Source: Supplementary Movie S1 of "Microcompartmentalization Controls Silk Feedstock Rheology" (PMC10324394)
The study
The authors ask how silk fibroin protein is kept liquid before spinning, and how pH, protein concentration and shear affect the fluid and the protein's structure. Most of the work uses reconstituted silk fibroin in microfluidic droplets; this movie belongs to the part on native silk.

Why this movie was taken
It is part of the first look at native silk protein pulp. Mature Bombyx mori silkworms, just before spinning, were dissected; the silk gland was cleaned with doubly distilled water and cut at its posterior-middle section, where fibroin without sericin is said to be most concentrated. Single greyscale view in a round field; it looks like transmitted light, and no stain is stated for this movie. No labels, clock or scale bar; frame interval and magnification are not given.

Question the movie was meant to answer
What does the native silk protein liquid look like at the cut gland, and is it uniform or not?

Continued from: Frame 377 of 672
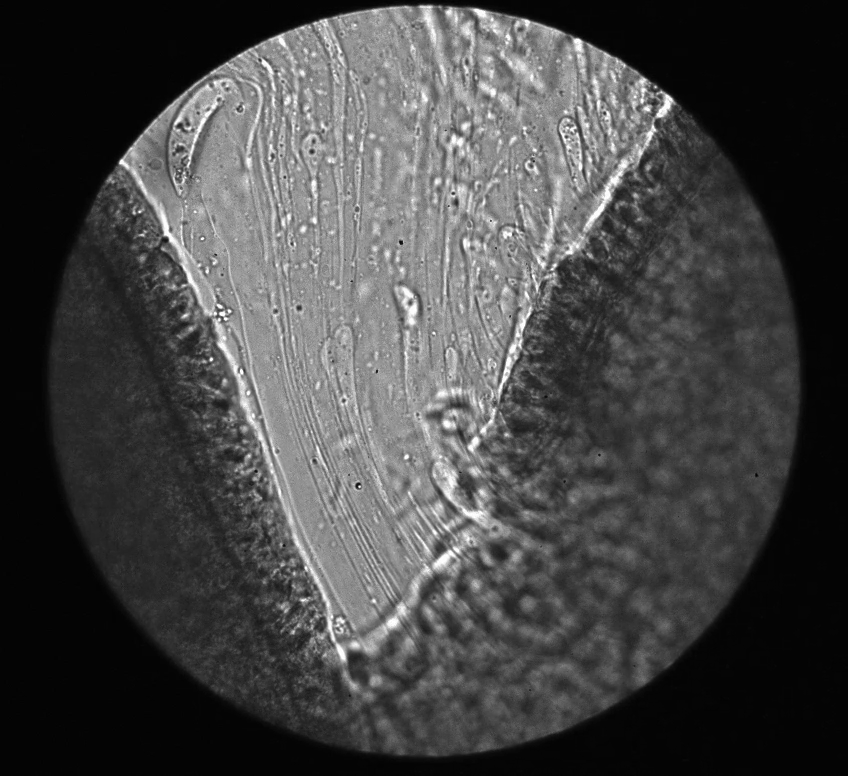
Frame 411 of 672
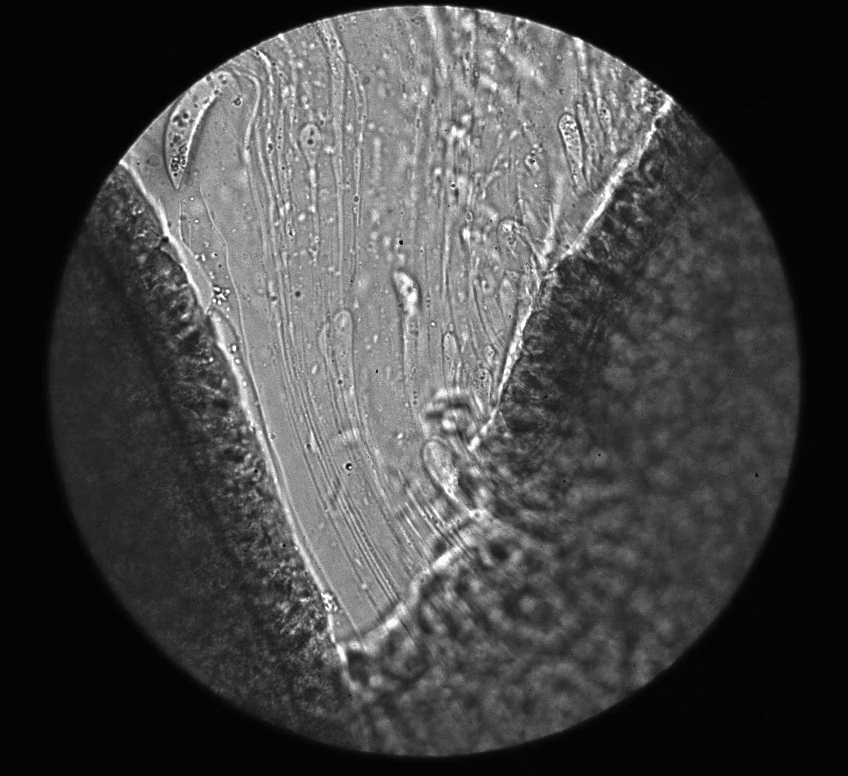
The pulp is still being pushed out at a steady creep, and the wall-side lane is fast right at the constriction. The newly emerged granular cluster, hugging the wall, advances about a third farther than the dark-rimmed droplet in the streaks, where a no-slip wall should hold it back. The older wall-side granules also move farther than the mid-wedge body, while the two-droplet body moves about half as far as the droplet and the far-wall oval barely moves.

The clear body against the wall keeps a distinct rear end beside those older granules and creeps far more slowly than they do. The granules slide around its outer face, so shear is concentrated in a narrow lane between slow fluid on the wall and the streaked pulp.

At the opposite tissue tip, the large smooth-edged body lengthens: its rounded front advances while a narrow tail still runs back to the tissue. Either flow is stretching a soft body caught there, or more of it is sliding out. This is probably how the streaks' rounded fronts and tails form.

The granules at the hooked body's rear now lie within a sharply pointed, continuous outline. Overlap in depth or refocusing still explains this better than uptake, since no opening or fusion is visible. Nothing suggests local gelling.

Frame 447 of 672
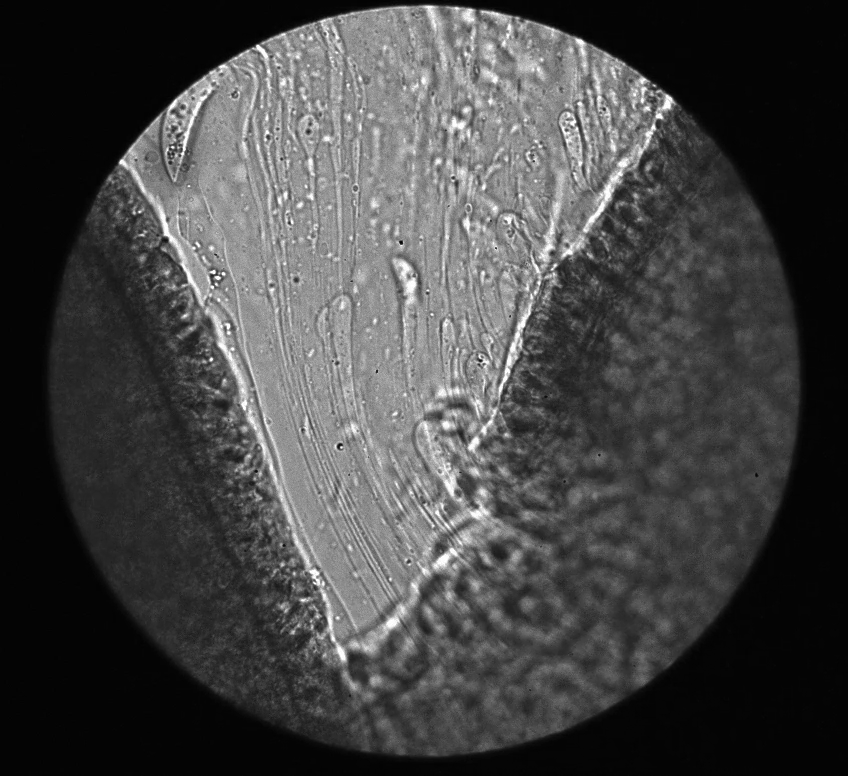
The pulp keeps creeping outward at an undiminished pace, and the hidden lumen still feeds it: another small dark droplet emerges from beneath the tissue edge at the narrow end and joins the streaks. The granular cluster hugging the wall there moves about a third farther than the dark-rimmed droplet, and the older wall-side granules outrun the mid-wedge body, so the fast lane along this side looks persistent. Nearer the wide end, those granules now run outside the clear body on the wall, which has thickened further.

The smooth-edged body at the opposite tissue tip advances its rounded front almost as far as that droplet, while its rear still runs back to the tissue. It looks longer and broader, which favours more of it sliding out over stretching of a fixed volume, although focus may contribute. Just beyond it, granules near the wall now sit inside a clearer rounded outline, probably a soft compartment rather than loose debris.

The two-droplet body keeps its tail, and the hooked body and far-wall oval still lag. Nothing visibly merges or gels.

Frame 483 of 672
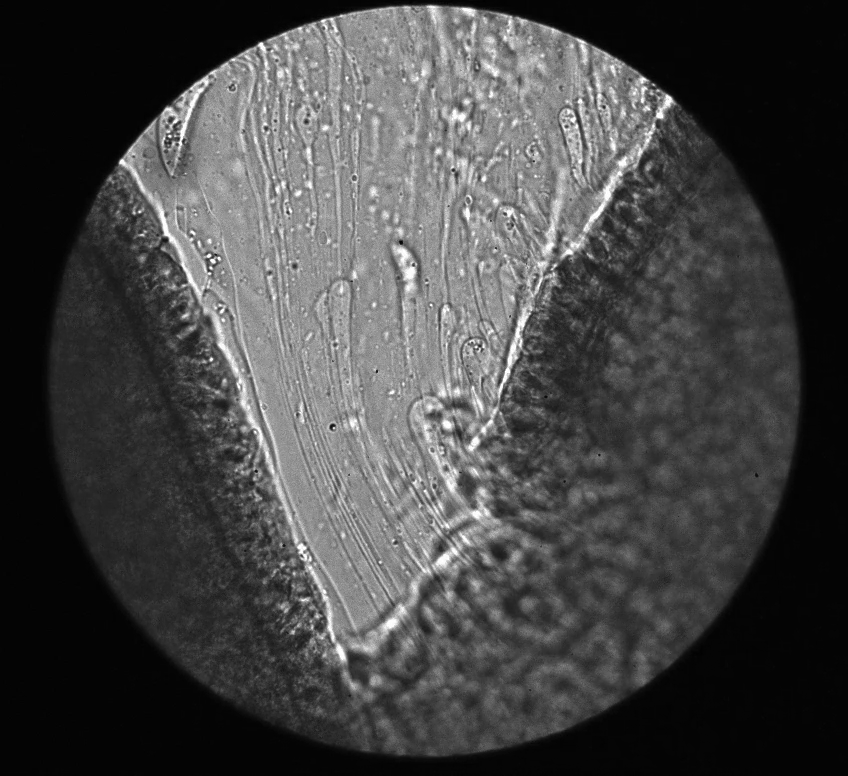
The pulp is still creeping outward between stationary walls, with no sign that the push is fading or that this region is gelling. The granular cluster hugging the wall near the constriction moves about 30 per cent farther than the newly emerged dark droplet, which rides the streaks at about the same level. The narrower channel cannot explain that difference, so the wall-side lane really is faster there, probably because it is less viscous or slips. The older wall-side granules likewise outrun the mid-wedge body.

At the opposite tissue tip, the smooth-edged body keeps sliding out with its rear still hidden. Ahead of it, the granules travel together inside a now distinct rounded front, strengthening the idea of a soft compartment. A membrane, a liquid interface or a sharp concentration boundary could hold that outline.

The cluster granules within the hooked body's outline still gain on that body, moving about a fifth farther than its own granules. Continued sliding fits overlap in depth better than trapping, and still shows no uptake. The two-droplet body moves about half as far as the dark-rimmed droplet and keeps its tail.

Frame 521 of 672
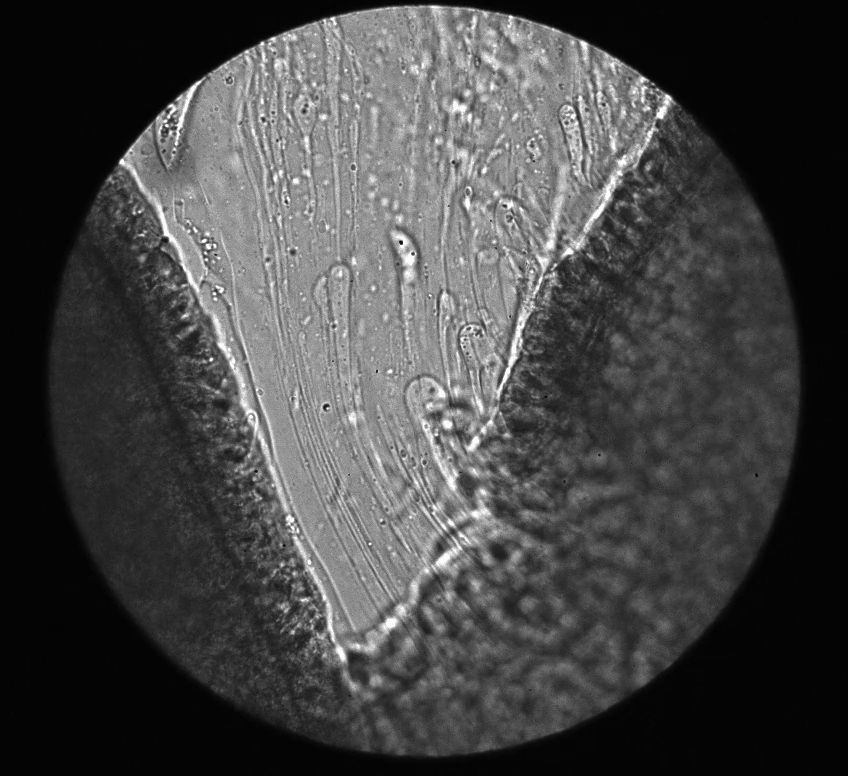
The pulp is still creeping out at much the same pace, so the push persists and this region has not visibly gelled. The dark-rimmed droplet moves about twice as far as the two-droplet body, while the far-wall oval barely shifts. The older wall-side granules again outrun the mid-wedge body. A small pointed loop, now distinct against the same wall, follows at about three-quarters of the droplet's pace. It is probably a soft body or strand carried in the pulp, slowed by the wall.

Farther out, the clear body on the wall has grown thicker again, and a second clear region with an arched front abuts its rear. Both lag far behind the granules passing them, so this wall does hold back some fluid, and the two keep a sharp boundary where they meet.

At the opposite tip, the smooth-edged body has pushed its head well clear of the tissue, rounder and slightly broader, its rear still hidden. The granule-filled compartment ahead moves less and looks drawn into a longer arch, its granules more spread out; the body behind is closing on it, but each keeps its own edge.

A bright mid-wedge body seems to take in a dark speck, but the speck stays fixed, probably on the glass or optics, as the body slides by.

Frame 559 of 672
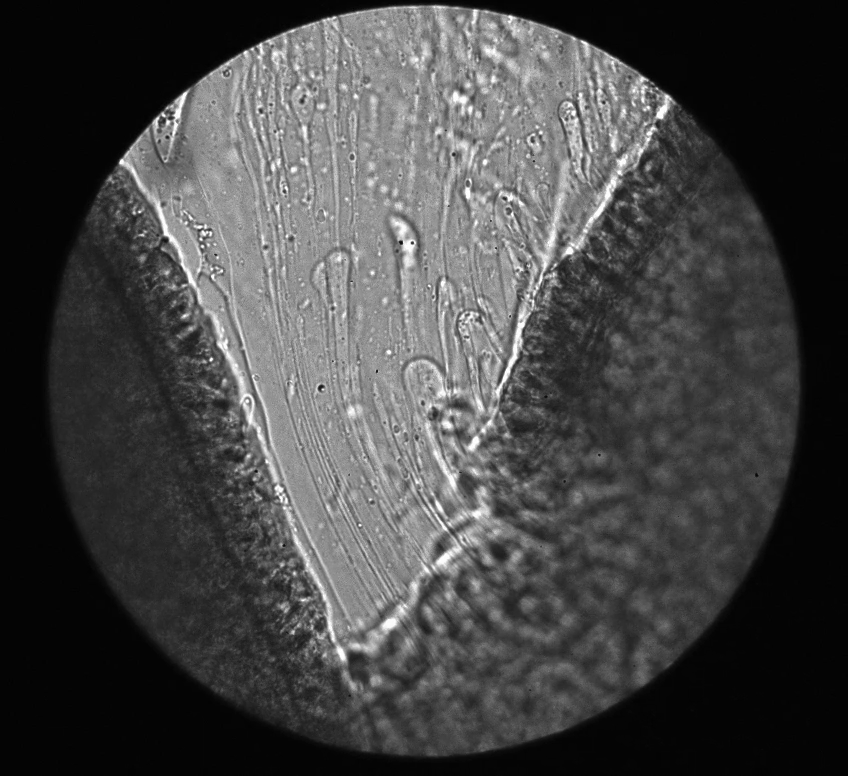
The pulp is still creeping out under a steady push, with no sign of gelling. The dark-rimmed droplet moves about twice as far as the two-droplet body, while the far-wall oval barely shifts.

In mid-wedge, a pale body's rounded front now has a clearer cap-like edge. The lobe at its side, present since the body came up the streaks, seems continuous with the head. A soft front that slows while liquid arrives from behind would broaden this way. Two adjoining or overlapping bodies, or refocusing, could look similar, so I do not call it fusion.

The small loop by the wall nearer the constriction advances about three-quarters as far as the dark-rimmed droplet. The arched front of the clear region beside the older granules moves less than half as far, probably slow pulp near the wall. A small group of granules that lay within the arch moves at nearly the droplet's pace and has crossed beyond its edge without visibly bending it, so it probably travels at another depth. The older granules are drawn into a looser chain as they pass, still distinct. At the opposite tip, the smooth-edged body gains slightly on the granule-filled compartment, and both keep their boundaries.

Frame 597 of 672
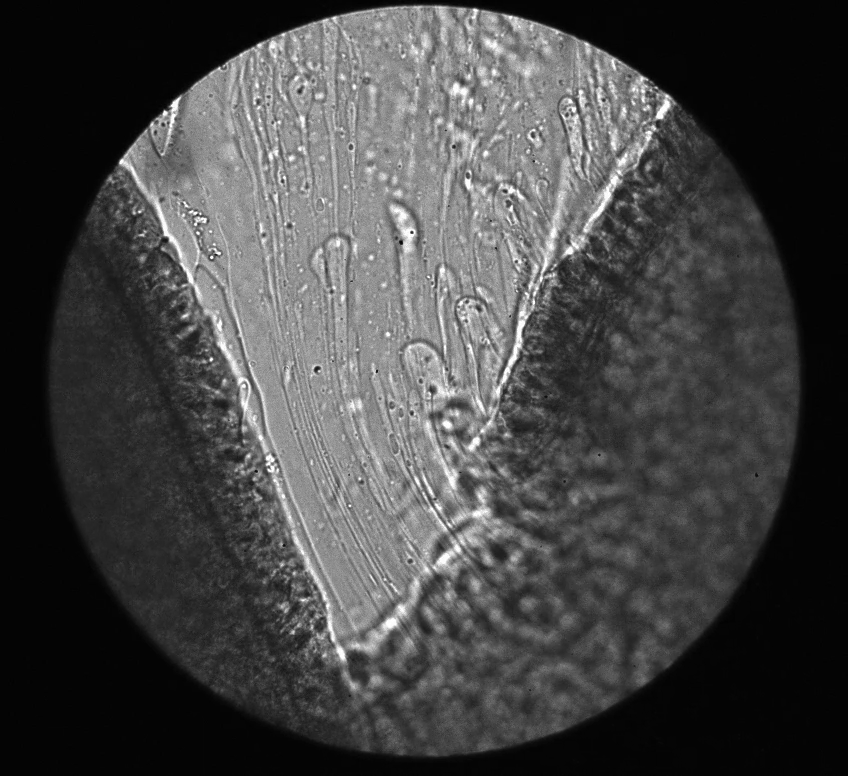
The pulp is still being pushed out steadily between fixed walls, and the hidden lumen still feeds it: another small dark droplet slips from beneath the tissue edge near the constriction. The dark-rimmed droplet again moves about twice as far as the two-droplet body, with no sign of local gelling.

The wall-hugging granules behind the small loop move more than twice as far as the loop itself, closing the gap between them. The loop now trails a clearer, narrow neck, as expected if a soft body is drawn out by shear, though focus may contribute. The arched front beside the older granules creeps forward a little under half as far as the droplet, and the clear body ahead of it still bulges from the wall. Slow fluid therefore persists on the tissue while granules stream past it.

In mid-wedge, the cap-like front keeps its side lobe as it advances, which favours a persistent fold or two adjoining bodies over rapid fusion. At the opposite tip, the smooth-edged body still gains slightly on the granule-filled compartment, and both keep separate edges.

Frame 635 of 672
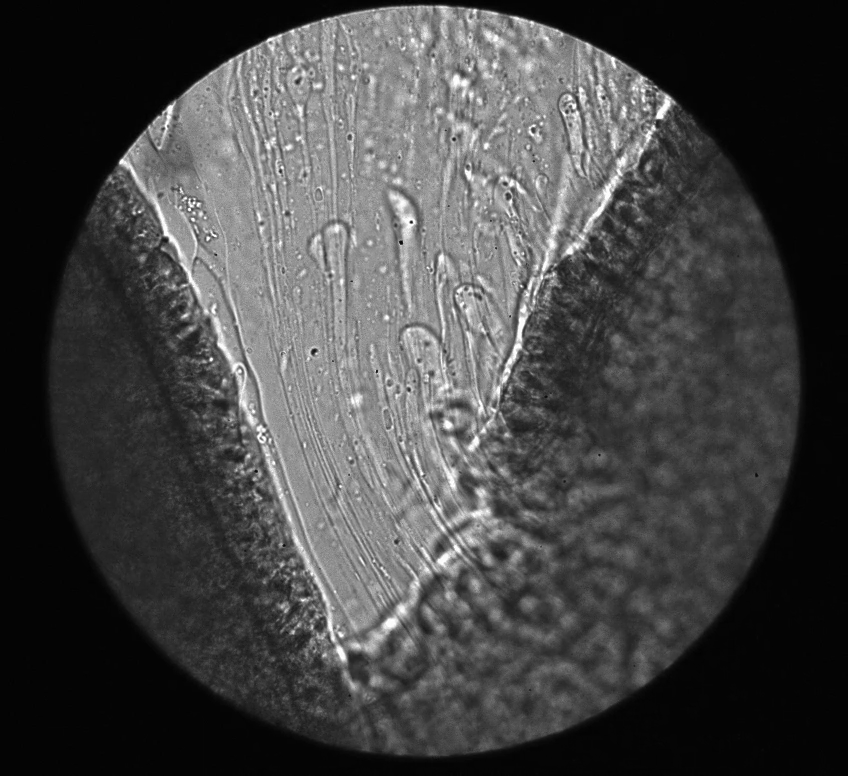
The pulp is still creeping outward under a steady push, with no sign of gelling here. The newest dark droplet has moved clear of the tissue edge near the constriction, the dark-rimmed droplet goes about twice as far as the two-droplet body, and the far-wall oval barely shifts.

The granules behind the small loop travel more than twice as far as the loop, and farther than any tracked droplet in the streaks. This supports a fast, probably less viscous lane along the wall. The loop, the arched front and the clear body beyond it all lag, so the wall drags on some fluid while lubrication is local.

Farther out, the older granules' loose chain has shortened and partly regrouped, as its rear advances farther than its front. Slowing liquid would compress an aggregate this way, and their repeated opening and bunching fits weak cohesion better than solidification.

The cap-like front keeps its side lobe, and the smooth-edged body gains further on the granule-filled compartment without visible merging.

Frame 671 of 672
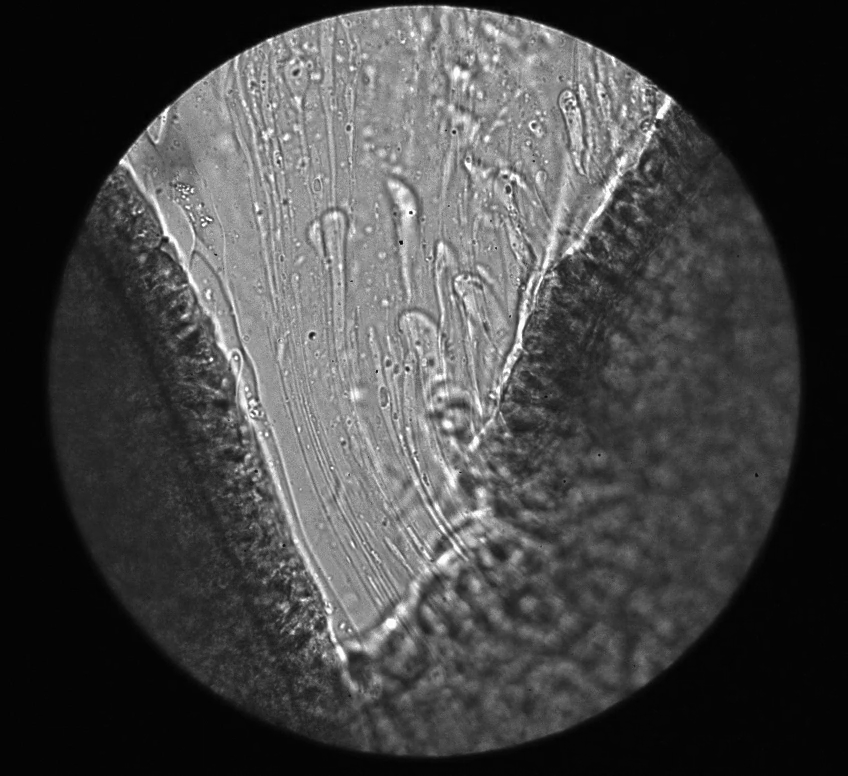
The hidden lumen is still feeding the pulp as the recording ends: a few granules and a faint rounded body appear at the narrow end beside the wall. The flow shows no sign of running down. The wall-hugging granules move farthest, then the newest dark droplet, the dark-rimmed one somewhat less, the two-droplet body about half as far as the latter, and the far-wall oval least.

The wall granules catch the small loop's neck and bunch against it without visibly fusing, consistent with a fast lane meeting local drag. Farther out, two clear bodies still bulge from the wall and meet at a sharp boundary. The cap-like front keeps its lobe, and the smooth-edged body still gains on its granule-filled neighbour.

So this native pulp is a flowing but heterogeneous liquid, whose soft compartments shear, fold and crowd without visible mixing or fibre formation here. High viscosity, weak interfaces or membranes could preserve them. Unstained contrast cannot show which bodies contain fibroin, or how much structure cutting and water contact created.

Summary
The silk gland's secretory cells surround a lumen filled with concentrated, viscous protein. Cutting opened that store, and pulp crept from the narrow end between stationary walls throughout frames 1–671 (real time unknown). The pace at fixed places in mid-wedge and near the wide end stayed nearly constant, so the push did not run down. The pulp slowed as it spread: the dark-rimmed droplet travelled about twice as far as the two-droplet body. The drive is unseen; wall recoil, mounting pressure or swelling could each contribute.

Soft bodies recorded the deformation. A wall-side granular cluster reached the hooked body's rear (frames 137–275) and then slid through its outline, always faster than the body, probably at another depth. From about frame 309 a clear layer thickened against the same wall and steered granules around it; a second, arched one abutted it by frame 521. The hidden lumen fed new droplets, granules, an elongated granule-filled body (frames 35–137) and a large smooth-edged body (from about frame 343) into view. A mid-wedge front with a side lobe, present by frame 275, kept it to the end. Compartments sheared, folded and crowded without visible merging. I saw no local gelling or fibre formation.

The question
The native pulp at the cut is a flowing, clearly non-uniform liquid. A smooth matrix carries parallel streaks, droplets, granular clusters and elongated compartments. Frame 1 shows this structure, frames 1–171 show the flow, and frames 343, 483 and 671 show that heterogeneity persists while new material arrives. In other work, micrometre-scale fibroin compartments were reported in the posterior-middle gland [PMC9772184]; some bodies here could be related, but the movie cannot show that.

The movie answers appearance and uniformity clearly at this scale, but composition only partly. Unstained contrast cannot tell which bodies hold fibroin, water, sericin or debris. Cutting, rinsing water or mounting may have created some of the structure, so one opened gland cannot show what the intact lumen looks like.

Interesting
1. Granules in a narrow lane along one wall outran streak pulp at the same level, by about 30 per cent near the constriction (frames 447–483). Yet clear bodies on that wall, and the oval by the opposite wall, lagged, so lubrication is local. The speed difference is well supported; a less viscous layer is likely, its identity unknown. Sericin, less viscous than fibroin, has been proposed as a lubricant [PMC10880417], and water separating from sheared native silk may allow wall slip [PMC10265709]. Test with particle tracking at several depths and sericin and fibroin labelling.

2. Several bodies have rounded fronts and long tails, and crowd without visible fusion (frames 275–671). They could be protein-rich liquid phases, membrane-bound material or watery inclusions. The shapes are clear; their nature is unknown. Test with membrane dye, Raman imaging, photobleaching and micropipette contact between bodies.

3. Granular clusters recur along the same wall, opening and regrouping as they move. They could be secretory granules or cells and debris shed locally. Weak cohesion is fairly likely; origin is a guess. Test with DNA, lipid and fibroin stains, and compare glands opened in oil or isotonic medium with water-rinsed ones.

